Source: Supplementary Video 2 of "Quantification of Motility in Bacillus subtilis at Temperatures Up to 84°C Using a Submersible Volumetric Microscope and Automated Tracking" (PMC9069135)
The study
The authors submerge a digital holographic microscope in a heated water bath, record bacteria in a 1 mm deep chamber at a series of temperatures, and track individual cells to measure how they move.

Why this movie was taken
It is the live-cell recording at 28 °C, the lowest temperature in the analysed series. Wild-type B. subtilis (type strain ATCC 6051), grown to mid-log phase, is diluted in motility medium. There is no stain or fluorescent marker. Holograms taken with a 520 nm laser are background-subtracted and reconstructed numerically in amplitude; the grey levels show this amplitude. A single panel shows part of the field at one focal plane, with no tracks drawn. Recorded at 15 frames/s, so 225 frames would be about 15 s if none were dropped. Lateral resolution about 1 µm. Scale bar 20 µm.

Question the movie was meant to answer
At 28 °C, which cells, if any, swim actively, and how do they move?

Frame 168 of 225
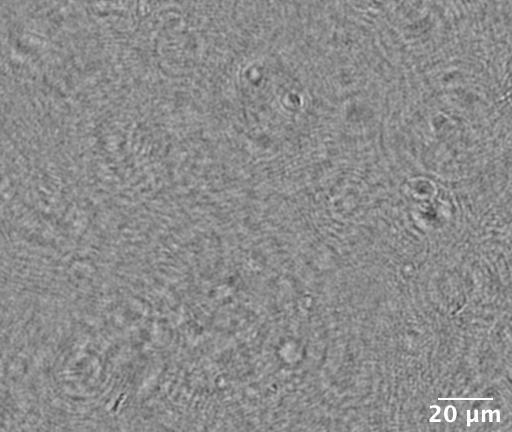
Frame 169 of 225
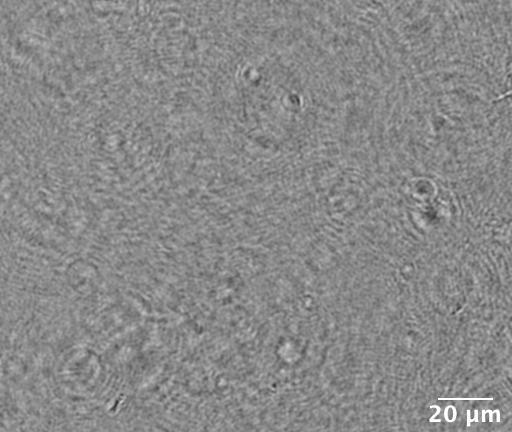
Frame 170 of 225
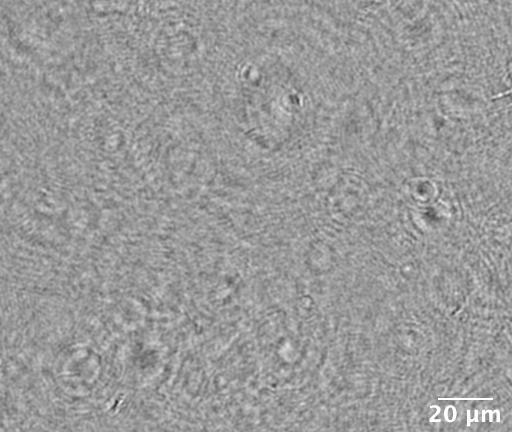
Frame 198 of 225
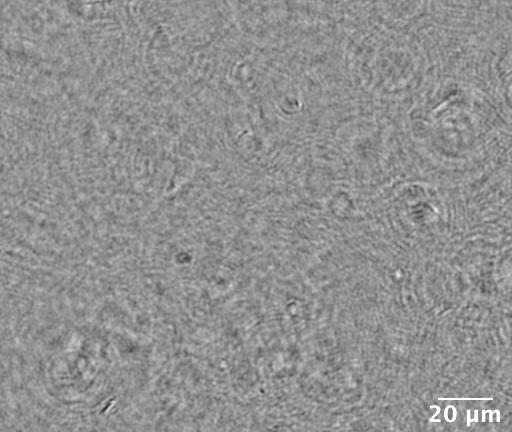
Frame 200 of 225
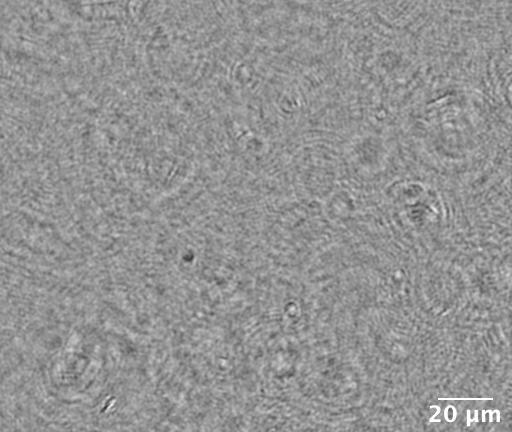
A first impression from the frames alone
A slow cell climbs steadily at about 4 µm/s across the drift, between the swimmers and the drifting cells. Seen: the cell stays in place at about frames 167-173, then shifts some 12-14 µm toward the upper field by frame 218, with almost no leftward movement. The ringed neighbour on its right moves about 2 µm/s leftward over the same time and slightly down. The first showing gives a similar climb. The notes treated this cell as merely crossing focus. Relative to that neighbour it moves near 5 µm/s, and the path looks too long and too steady for diffusion. Inference: it may be a weak swimmer (few flagella, poor bundle, long body), a cell swimming mostly along depth, or the start of a run. If real, the population is not simply swimmers and non-swimmers.

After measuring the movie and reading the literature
The "slow climber" is an uneven, ordinary swimmer
One bacterium that looked like a slow, steady riser is an active swimmer that nearly stops, turns and speeds up again, at speeds the source paper already plots for this temperature, so it does not reveal a new class of cell.

What could not be tested comes first. One cell in one event is described here; flagella are invisible, the raw holograms are not available, and the depth scale is uncalibrated. Neither the cause nor a separate class of slow swimmers can be established from this movie.

The cell is real. Video 2 shows one sequence of about 112 frames twice at two focal planes, so the "similar climb" is the same event. Followed separately in each plane, the cell agrees within about a pixel. Its average, 4.8 µm/s relative to the drift, matches the reader's estimate, and it is the only one of 26 long tracks with a net speed above 1.3 µm/s.

It is not steady. In 12-frame windows its speed falls to 0.5 µm/s and rises to 9.4 µm/s in both reconstructions; none of 2,000 simulated constant-speed swimmers, in any of nine settings, varied so much. Between the two climbs it nearly stops, then moves sideways at 5-6 µm/s before climbing again. My first wording, a one-second pause, was too strong.

Diffusion is excluded. Flow is unlikely: a neighbour with similar rings moves left and down, although its ring size is trustworthy only in the earlier frames. None of six killed cells exceeds 3.4 µm/s over 12 frames.

Before the climb, at frames 162-178, the rings contract in both planes while the cell hardly moves across the picture. The change, 43 px² in squared radius, exceeds the 8-14 px² in three usable comparison cells, but two others gave 62-64 px² with failed ring fits and only one comparison cell was clean throughout. A swim along depth is therefore suggestive, not shown. During the climb itself the ring is nearly constant, so the climb is not mainly along depth.

The simplest reading, about 80%, is an ordinary swimmer that changes speed and direction. A weak swimmer stays possible at about 15%, because its bursts of 7-9.5 µm/s are slower than the paper's mean of 16.

The paper already contains this range. Fig. S7 plots individual 28 °C speeds as a graded spread from about 3 to 32 µm/s, with about 5 of 36 below 8, and Table 1 lists run-and-tumble tracks and net displacements of 0.2-16 µm/s. Its speed measure is inflated by jitter, since killed cells score about 10, so the match is approximate. Published 3D tracking notes that motion perpendicular to the plane looks stationary. The reader was right that the cell is active; the claim of steady slow climbing, and of a population finding, is not supported.

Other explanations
Weak or impaired swimmer, about 15%. For: the in-plane bursts are only 7-9.5 µm/s at nearly constant ring size, slower than the paper's mean of 16; blurred body often looks crosswise to travel from frame 187. Against: uneven speed, probable depth leg. Cannot be settled without flagella or 3D data.

Local flow, about 2%. Neighbour N1 has similar ring radii in both planes over frames 122-162 (5.9-6.5 and 7.9-8.7 px) and moves (-1.9, +1.2) µm/s, the opposite way vertically. Its ring readings become unreliable after about 175, so same-depth matching is only for the earlier frames; a narrow jet at the cell's own depth was not excluded directly. Flow that stops, turns and restarts within 2 s would also be needed.

Diffusion, under 1%.

Different cells linked: about 2% for frames 172-225, perhaps 10% before 166, where the image is faint; this also limits the depth leg.

Moving fringe, about 1%. Fringes do fool the linker in Video 8 (up to 4 µm/s), but this cell has a bright core with concentric rings, at a position independent of focal plane.

Wrong time base, under 5%: three neighbours and the paper agree on D of about 0.13 µm²/s, mine 0.13-0.24.

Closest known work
PMC9069135 (source, opened): nearest. Same strain, temperature and recording; Table 1 and Fig. S7 show slow motile tracks and a graded spread, Fig. 6J shows direction changes. Left over: only the frame-by-frame description of this one cell and its possible depth leg.

PMC4659942 (opened; Taute et al. 2015): 3D tracking including B. subtilis run-and-tumble; states that in projection a stationary bacterium cannot be told from one moving perpendicular to the plane. Same explanation of the apparent hold; different strain and method.

PMC7940165 (opened): simulated B. subtilis-like cells; poorly bundled configurations swim slower. Supports the weak-swimmer rival in theory only.

PMC7298715 and PMC3917375 (passages read): B. subtilis speed distributions in liquid and swarm; E. coli flagellar number. Neither addresses such a cell in the passages read.

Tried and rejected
Counting the two showings as two events: same frames at another focus. Automatic linking in the killed movie: followed fringes, replaced by template matching of six cells. My own "second-long pause": withdrawn in part after windowed speeds. Ring size as a general depth measure: usable in 3 of 5 comparison cells and clean throughout in 1. Body orientation: defocused, unreliable. Positive control: the linker, with looser settings, finds a directed swimmer at about 10 µm/s in both showings and 12-16 µm/s swimmers in Video 3, but misses the fastest cells, so it cannot give a speed distribution or test for a separate slow class.

